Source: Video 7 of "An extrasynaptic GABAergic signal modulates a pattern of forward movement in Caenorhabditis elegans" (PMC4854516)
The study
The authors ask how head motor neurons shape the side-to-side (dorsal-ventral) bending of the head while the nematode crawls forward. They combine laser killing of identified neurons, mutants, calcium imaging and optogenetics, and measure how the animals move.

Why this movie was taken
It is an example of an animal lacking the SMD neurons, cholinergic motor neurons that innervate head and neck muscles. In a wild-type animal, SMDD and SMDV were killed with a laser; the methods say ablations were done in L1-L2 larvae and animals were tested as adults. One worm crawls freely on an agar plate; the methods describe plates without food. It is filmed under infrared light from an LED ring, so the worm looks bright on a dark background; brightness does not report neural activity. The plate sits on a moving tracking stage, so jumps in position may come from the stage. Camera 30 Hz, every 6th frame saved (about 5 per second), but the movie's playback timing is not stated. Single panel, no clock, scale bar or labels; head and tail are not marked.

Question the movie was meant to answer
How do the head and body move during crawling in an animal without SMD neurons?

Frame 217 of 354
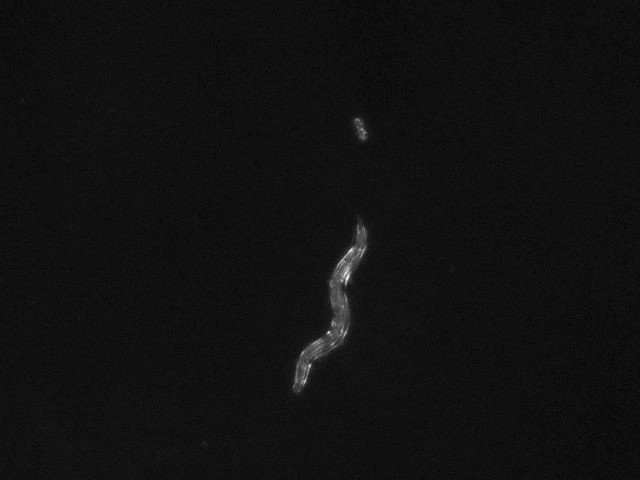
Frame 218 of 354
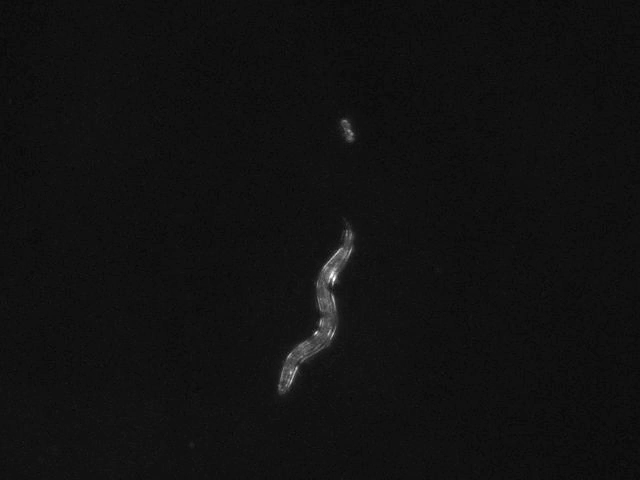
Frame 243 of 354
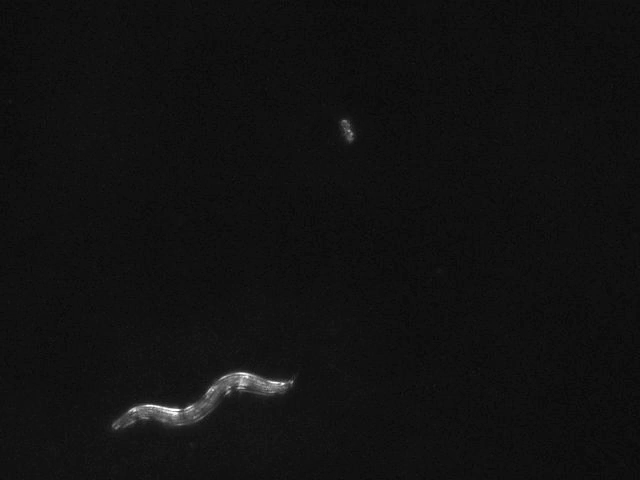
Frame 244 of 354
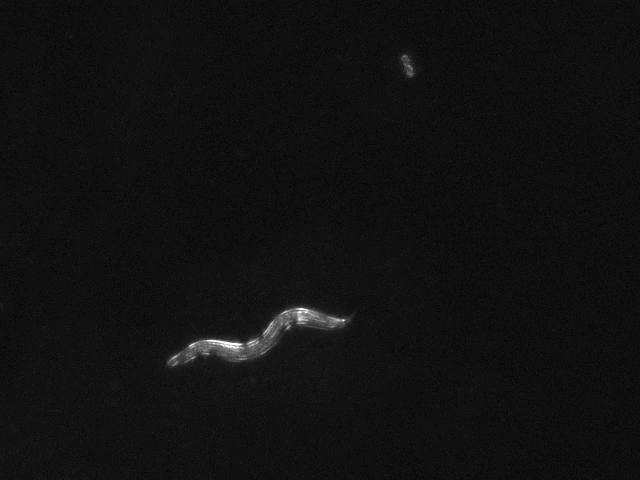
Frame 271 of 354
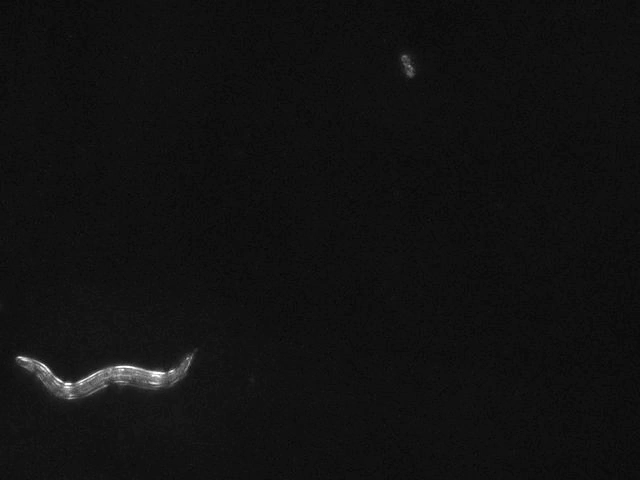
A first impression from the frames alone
The first head bend away from the turning side after a restart is not passed into the trunk. After the first reversal, the away-side head bend (214–218) fades behind the head and is almost gone by 225. After the second, the away-side bend is the deepest of the movie (328–332), yet it is slight by 336, and the hind half is nearly straight at 343. In both cases the next bend, toward the turning side, is relayed. A proprioceptive chain in which each segment follows the bend ahead should pass a deep bend at least as well as a shallow one. Relay is therefore probably gated, by forward motor drive that is still recovering or by a dorsal-ventral difference. Two events cannot separate these.

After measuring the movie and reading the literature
Bend opposite a worm's turn fades after reversing
In one worm lacking SMD head neurons, after each of two short backward moves one head bend largely faded by mid-body while the bends on the other side grew, which looks at least partly like the added one-sided bending that worms are known to use when turning; no unoperated worm making the same manoeuvre was available for comparison.

The test that would settle this is missing: no movie scored shows an intact worm resuming forward movement after a reversal, and nothing here reports neural or muscle activity. What follows rests on two events in one animal.

The worm lacks the SMD head motor neurons. It crawls forward, backs up briefly twice, and each time resumes. The first reader saw that a head bend away from the coming turn was not passed into the trunk, and proposed that relay between segments is gated.

The observation holds, 2 of 2. Tracing the midline in every frame, ordinary away-side bends keep about 84% of their head curvature at mid-body; these two keep 16% and 21%, and the other 18 keep at least 63%. Raw crops agree and stage jumps do not produce it. Two details change. A weak bend still reaches the rear, and in the first event a turning-side bend travelled first after the restart and passed fully.

The explanation is less settled. If relay had simply failed, turning-side bends should be ordinary. Instead all three beside the lost bends are larger than each of 19 others. That favours a turning bias added to a travelling wave. Milder examples occur in forward crawling without a reversal, as heading drifts to the same side. The label 'away side' also partly follows from the outcome, because one lost bend turns the path the other way. Against a pure bias, the turning-side gain is only about half the away-side loss, and in the first event the wave is slightly smaller than in any of 33 comparison groups. In the second, the worm barely advanced and its head swung deeply the other way. I therefore favour bias with some genuine weakening, at about 0.6.

The nearest paper opened describes the return to forward movement as a head swing followed by a one-sided curvature pulse on top of a continuing body wave (PMC5030097). Abrupt changes of gait after reversals are reported too (PMC3391229), and ablating one SMD class biases steering (PMC6010301). The source paper excludes reversals and turns and plots head amplitude and calcium correlations for SMD ablation (Figures 3-5).

Other movies do not support a restart rule. The RME-ablated worm's one clear restart passed its first two bends, and it loses bends often without restarts (8 of 32); wild type lost none of 14 in steady crawling. The ventral side could not be identified. No role for SMD can be claimed. This looks like a modest case of post-reversal turning.

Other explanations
1. Relay of the away bend is truly weakened at restart, by gating or still-recovering forward drive, with no bias (about 0.25). For: '+' growth covers only about half of the loss, and event-1 wave size is below all 33 comparison groups; in event 2 speed is low (median 3.8 px/frame against 5.9; near zero at 329, -0.9 at 334). Against: '+' bends grow 3 of 3; in event 1 speed is near normal (5.6) and the earlier '+' bend passed fully (ratio 1.0).
2. Fixed dorsal-ventral weakness in relay (about 0.05). For: both lost bends are on the same anatomical side. Against: 18 of 18 other away bends pass at 0.63 or more.
3. Deep head bends do not pass because trunk bending saturates (about 0.05; event 2 only). For: Video 2 bends of about 10 pass at 0.33-0.40. Against: event 1 had an ordinary head bend (5.2); gar-2 bends of about 9.5 pass at 0.59-0.76.
4. Tracing or stage artefact (about 0.03). Against: visible in raw crops, robust to smoothing.
Cutting across these: SMD loss as cause cannot be tested here. SMDD-only ablation gives ventral and SMDV-only dorsal circling (PMC6010301), so uneven ablation could add a bias. The ventral side was not identified: a slight mid-body dent on the '+' side was not reproduced.

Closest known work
Nearest: PMC5030097 (opened, passages). Wild-type escape and foraging turns: return to forward movement is marked by a two-sided head swing, then a one-sided curvature pulse travelling head to tail, superimposed on a continuing body wave; post-turn heading change follows mean bend. Same: reversal, opposite head swing, one-sided bend, wave continuing. Differs: deep coils, intact animals, no scoring of how far the opposing bend travels. Left as new: that count (2 of 2) in a worm without SMD.
PMC3391229 (opened, passages): trails as piecewise harmonic with sudden parameter changes, including veering after reversal. Differs: intact animals, no loss of a head bend. It cites Kim et al. 2011 on shallow turns (not opened).
PMC6010301 (opened, passages): SMDD or SMDV ablation biases steering. Differs: single classes, forward circling, no restarts.
PMC8932558 (opened, passages): post-reversal head bends and omega turns in flp-18 mutants; those passages do not cover relay.
Abstract only: PMC7338056, PMC3614513, PMC6325537, PMC8560089, PMC4653917.

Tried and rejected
First midline run timed out; redone on crops. Wild-type threshold raised for its rising background. Greedy tracking crossed reversals and unconstrained path tracking jumped to later waves; only slope-limited tracking is used for ratios. Vulva search failed. Video 8 unusable. Rejected: 'first bend after restart fails' (event 1); 'deep bends always pass poorly' as a full account (event 1, gar-2). Withdrawn after checking: my earlier claim that the wave size is simply near normal; event 1 is just below all 33 comparison groups, so bias alone does not account for it.

